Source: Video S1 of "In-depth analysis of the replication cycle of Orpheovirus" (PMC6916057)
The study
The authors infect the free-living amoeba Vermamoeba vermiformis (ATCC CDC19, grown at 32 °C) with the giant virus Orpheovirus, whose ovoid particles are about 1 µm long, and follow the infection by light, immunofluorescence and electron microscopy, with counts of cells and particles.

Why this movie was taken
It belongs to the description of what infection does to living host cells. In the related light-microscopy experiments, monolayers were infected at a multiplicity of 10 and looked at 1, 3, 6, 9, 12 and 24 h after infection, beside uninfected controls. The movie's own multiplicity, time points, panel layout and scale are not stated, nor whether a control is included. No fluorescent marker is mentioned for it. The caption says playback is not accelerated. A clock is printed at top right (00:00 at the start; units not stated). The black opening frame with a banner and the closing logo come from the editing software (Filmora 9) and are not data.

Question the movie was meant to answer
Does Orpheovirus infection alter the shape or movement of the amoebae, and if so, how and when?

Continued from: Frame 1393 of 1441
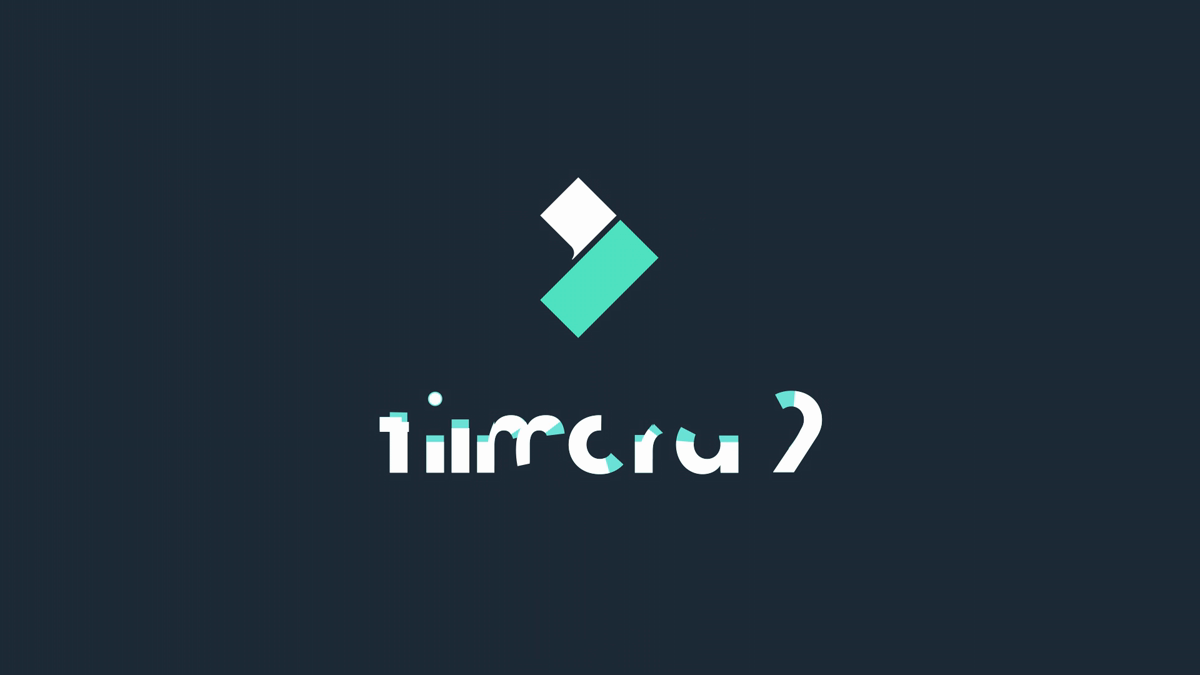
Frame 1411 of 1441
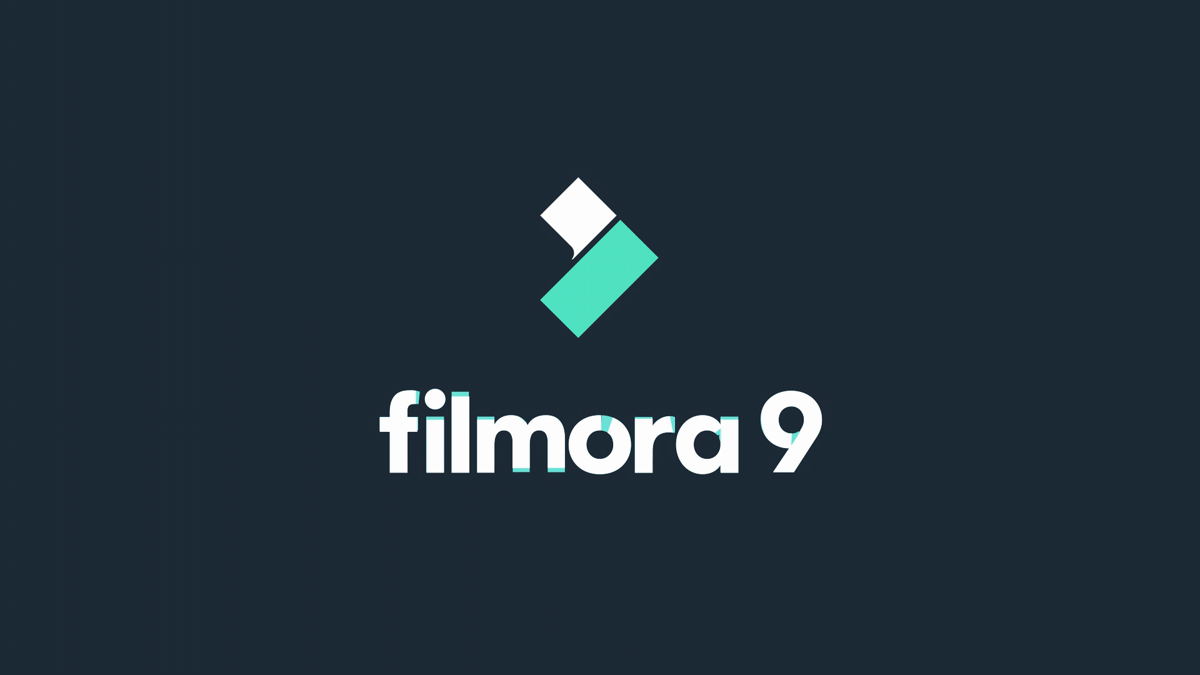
No amoeba is in view, only the closing logo, so this interval shows nothing about the cells. The evidence still ends at 00:44, with rods of the infected culture rocking beside lobed controls that stayed in place.

I earlier set culture density against a viral effect as if the two were separate explanations, which was too simple. If infection had already killed or loosened some amoebae before filming, the survivors would have fewer neighbours, and lower crowding could then be a consequence of the virus as well as a cause of the rod form. No such loss was seen here, and the starting densities are not stated, so this is a guess. Counts of attached and floating cells in both cultures from the time of virus addition would be needed to test it.

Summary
*Vermamoeba* crawls by balancing actin-driven protrusion, cortical contraction and adhesion, as known from other work; a virus that hijacks the cytoplasm could disturb any of these. From the first second the control amoebae are lobed and spread, and they hold their places to 00:44. They are not inert: protrusions come and go slowly, so outlines overlap by about nine tenths after six seconds and three quarters after forty-three. The large, pale, round control cell persists throughout.

The amoebae of the infected culture are already narrow rods or curved threads when first seen. Throughout, many pivot about one end, often through 15–35 degrees in about six seconds, and some lengthen and shorten reversibly, probably by tilting through focus. An apparent long thread parts from the cell at its end between 00:12 and 00:18, and a hinged pair closes by about 00:34 and reopens by 00:42. Their arrangement changes substantially, without clear directed crawling. Free granules drift slowly in one direction, several times slower than the faster free ends, some of which swing the other way. Flow in the focal plane is therefore unlikely to be the sole driver, but cortical force and faster flow above that plane remain unseparated.

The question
The movie answers partly. The amoebae differ clearly in shape: rods in the infected culture, lobed cells in the control (frames 187–1321, best in 541 and 1321). They also differ in movement: many rods swing while the controls stay in place and reshape slowly (frames 10–1321). This supports an effect of infection on shape and probably adhesion, but it is one field per condition, and an elongated cylinder is the normal motile form of this species (PMC9116030). Crawling cannot be judged, since neither culture visibly advances. "When" is not answered: the infection stage is unstated and no cell converts from lobed to rod. The mechanism is not shown.

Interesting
1. Many rods pivot about one end, which suggests that adhesion is confined to a small patch. I am confident of the pivoting, moderately of the patch. In *Acanthamoeba*, cells infected with medusavirus or a pandoravirus also rotate, though over minutes (PMC8552732), so the resemblance may be superficial. Imaging the contact area by interference reflection or TIRF microscopy, while applying known flow and blocking actin, would separate loose attachment from active force.

2. Fine granules fill the medium around the rods but are scarce around controls. Many jitter freely, but they could be virions, cell debris or bacteria, and I am unsure which. Immunofluorescence against the virus with a DNA stain would identify them, and tracking them at several heights would show whether raised ends meet faster flow.

3. Several rods meet end to end or in hinged pairs, and these contacts open and close. Surface changes could make infected cells sticky, or free ends may simply collide. I am confident of the contacts but not of any stickiness. Measuring contact lifetimes at matched density, in infected and control cells, would test it; a membrane dye would reveal single folded cells.

